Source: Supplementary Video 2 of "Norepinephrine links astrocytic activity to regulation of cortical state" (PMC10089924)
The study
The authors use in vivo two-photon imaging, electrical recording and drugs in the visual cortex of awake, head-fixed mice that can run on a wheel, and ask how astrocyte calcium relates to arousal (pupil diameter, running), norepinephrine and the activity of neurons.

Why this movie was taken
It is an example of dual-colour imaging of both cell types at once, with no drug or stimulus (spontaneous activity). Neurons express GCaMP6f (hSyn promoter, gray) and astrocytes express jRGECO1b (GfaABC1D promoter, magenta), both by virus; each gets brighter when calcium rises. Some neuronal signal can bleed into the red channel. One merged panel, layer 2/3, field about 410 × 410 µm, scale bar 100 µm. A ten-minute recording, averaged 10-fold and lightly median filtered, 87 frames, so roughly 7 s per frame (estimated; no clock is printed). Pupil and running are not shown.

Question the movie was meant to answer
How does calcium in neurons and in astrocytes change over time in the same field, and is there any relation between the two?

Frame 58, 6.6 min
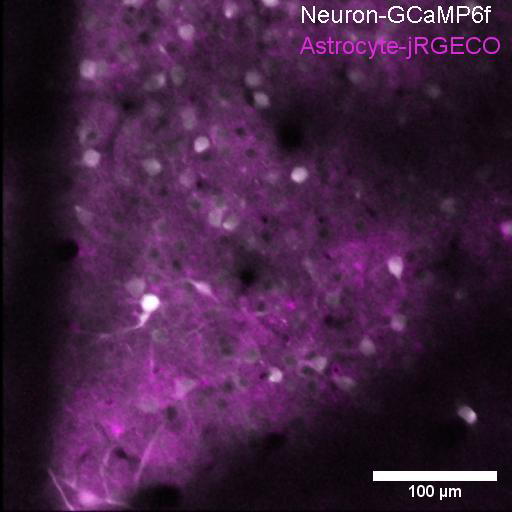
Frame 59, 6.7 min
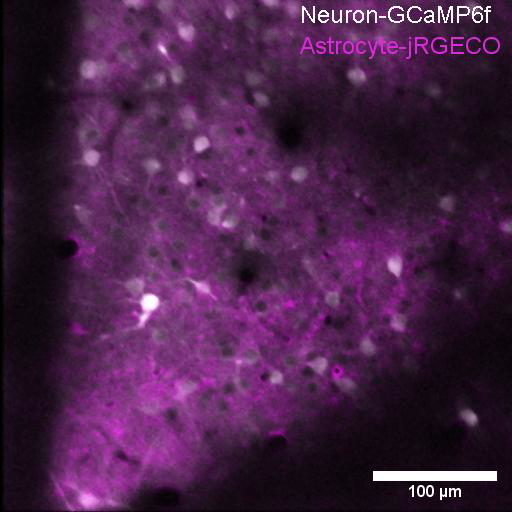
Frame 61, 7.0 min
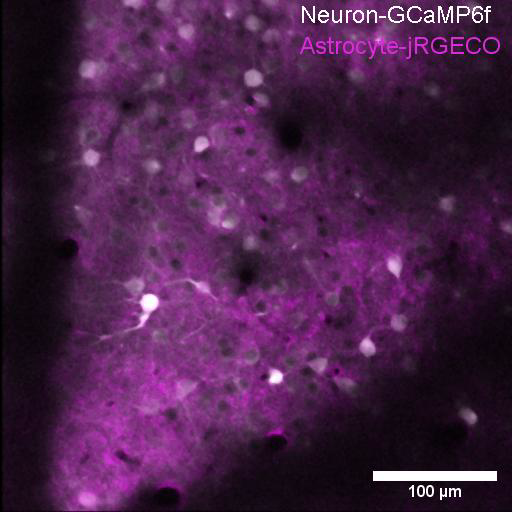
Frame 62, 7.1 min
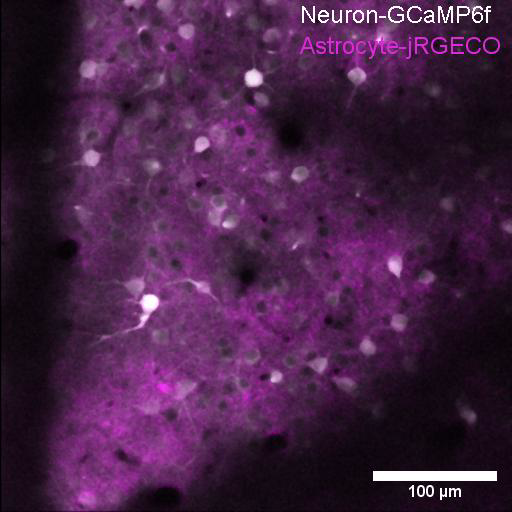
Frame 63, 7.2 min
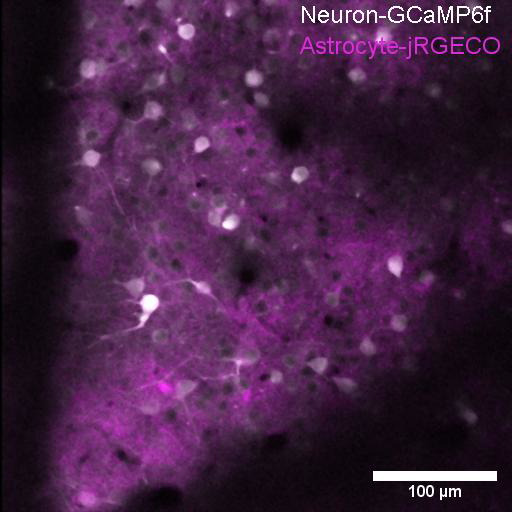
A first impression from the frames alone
The shared astrocyte rise is diffuse first; strong compact, soma-sized events follow in a few cells while the mesh is falling or undershooting. Seen: the 6.6-7.0 min rise fills fine processes and endfeet with few hot spots. The strongest compact jRGECO1b events come later: 7.1-7.9 beside the pyramidal-shaped neuron, 7.3-7.8 near the right-hand neuron, and 7.9-8.5 near the centre. Bulk mesh is meanwhile falling to its lowest level. Known: in other work, astrocyte signals can begin in processes and reach the soma with a delay after strong arousal. Inference: only some cells may pass a threshold for somatic store release after the shared drive, giving a delayed, cell-selective memory of it. The opposite signs of mesh and compact signal also mean a field average would hide this phase. The evidence is one complete event.

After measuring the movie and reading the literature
Some astrocyte spots peak after shared wave
After a field-wide calcium rise in astrocytes, five small bright spots peaked while the rest was fading; a short delay of this sort also appears in a second movie and is already known, while the later spots are not distinguishable from ordinary activity.

Near 6.6-7.0 min the whole astrocyte mesh brightens. As it fades, five compact patches, about the size of cell bodies, become very bright. This is in the pixels. With the sites masked, the mesh peaks at frame 60 and bottoms at frame 71, below its earlier range, in 95 of 95 blocks. The five sites peak at frames 65-73, about 35-90 s after the mesh. Green is flat there, so they are not leaking neurons, and raw signal rises, so they are not made by background subtraction.

Two corrections. Small hot spots are most frequent during the rise itself. Comparable large events occur at frames 1, 15, 16 and 49, and frame 1 is the tail of an earlier shared event.

The five are not alike. A and B grow out of the shared rise. E, C and D start abruptly near baseline during or just after the minimum, with no earlier rise around them.

In the GRABNE movie, 14 of 16 large patches near shared peaks rise after the rest of the field, by about 20 s. Some sites do so after more than one shared event. The excess at 0-27 s holds at six size cuts but only at P=0.025-0.05, before correction for four windows. Three results cut against a soma-integration reading: patches do not consistently lag their own surroundings (9 later, 6 earlier of 16), smaller events lag too, and the main movie's own short-lag window is not significant. In the A61603 movie compact events coincide with the shared peak at 11 s sampling.

The late phase fares worse. In the main movie it is significant only for the seven largest events (P=0.046) and a free window as rich is not rare (P=0.23). In GRABNE there is no excess at 36-99 s. A memory is not established; with so few events it is not firmly excluded.

The source text searched and nine figures viewed pool events or average fields. The early biology is in print: arousal-gated spread to somata that can outlast the mesh by tens of seconds in hippocampus (PMC11089000), soma lag in running cortex (PMC10278990), and an arbor threshold needing IP3R2 (PMC11649242).

Conclusion: a real observation. Its early part resembles a known delayed soma recruitment; its late part is probably spontaneous. Soma identity, norepinephrine drive and store release are untested here.

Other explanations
Cell-selective memory lasting 30-90 s, about 12%. For: the largest events (n=7 after frame 1) fall 5 of 7 in 28-97 s after two shared events (P=0.046). Against: 6 of 16 (P=0.126) and 9 of 33 (P=0.39) at lower cuts; a 13-frame window as rich arises by chance with P=0.23; no excess in the GRABNE movie at any of six cuts (P=0.38-0.71). Those tests have low power.

Pure chance for all five sites, about 15%. Against: A and B grow out of the shared rise, and the GRABNE short lag. For: no corrected significance in either movie.

Whole patch recruited later than the rest of the field, without inward spread: fits the GRABNE core-ring result (9 later, 6 earlier) as well as soma integration does; not separable at 7-9 s per frame.

Neuronal bleed-through: rejected in the main movie, green flat at cores.

Motion or focus: xy drift rejected; z-shift unlikely but not fully excluded.

Background subtraction creating events: rejected, raw cores rise 59-126 levels.

Undershoot from blood absorption: unlikely as main cause (green -1.4% against -6.9%), though neuronal activity also affects green. The undershoot is weak in the GRABNE movie, 0.3-1.7 levels, bleaching not removed.

Thick processes or endfeet rather than somata: not excluded.

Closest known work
Nearest: PMC11089000 (opened), hippocampal CA1, awake mouse. Signals go from processes to soma over seconds, conditional on arousal and calcium history, reproduced by locus coeruleus stimulation, reduced by alpha1 block; in prominent cases the soma outlasts gliapil by tens of seconds, and single astrocytes can deviate. Same: diffuse first, compact later, selective. Differs: region; separate new events at 70-90 s are not in the passages read.

PMC10278990 (opened): somatosensory cortex, locomotion; processes lead soma by 4.7 s (2.3-8.9), soma signal larger. Same order in cortex, shorter lag.

PMC11649242 (opened): cortex, sensory stimulus; soma recruited above about 23% of the arbor, IP3R2 needed for the surge. The reader's threshold idea is already proposed there.

PMC7758506 (opened): some somata respond and others do not to whisker stimulation, variable onset; different stimulus and time scale.

PMC12293227: not opened, abstract only.

Left as new: only the unproven 70-90 s phase.

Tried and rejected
Late compact rate, main movie: all events 14 of 59 in frames 62-74, P=0.078; mid cuts P=0.20-0.25; largest 4 of 7, P=0.015; free-window scan for those P=0.23. Circular shift 28-97 s: P=0.046, 0.126, 0.39 by cut; 76-97 s: P=0.034, 0.08, 0.24; 14-28 s: P=0.126-0.25. The GRABNE 0-27 s excess shows the same method can find a lag, but is itself only P=0.025-0.05 uncorrected. Core against own ring in GRABNE: no consistent order for large events (9 later, 6 earlier of 16). Large against smaller lag: P=0.125. Ring analysis at E, C, D in the main movie: no inward wave. A61603 movie: compact events at lag 0 (3.78 per frame against 0.53 at +1 to +2); noisy, half the frames kept, image jumps; baseline has only 4 shared peaks. Searches for minute-scale delayed soma events: nothing closer.

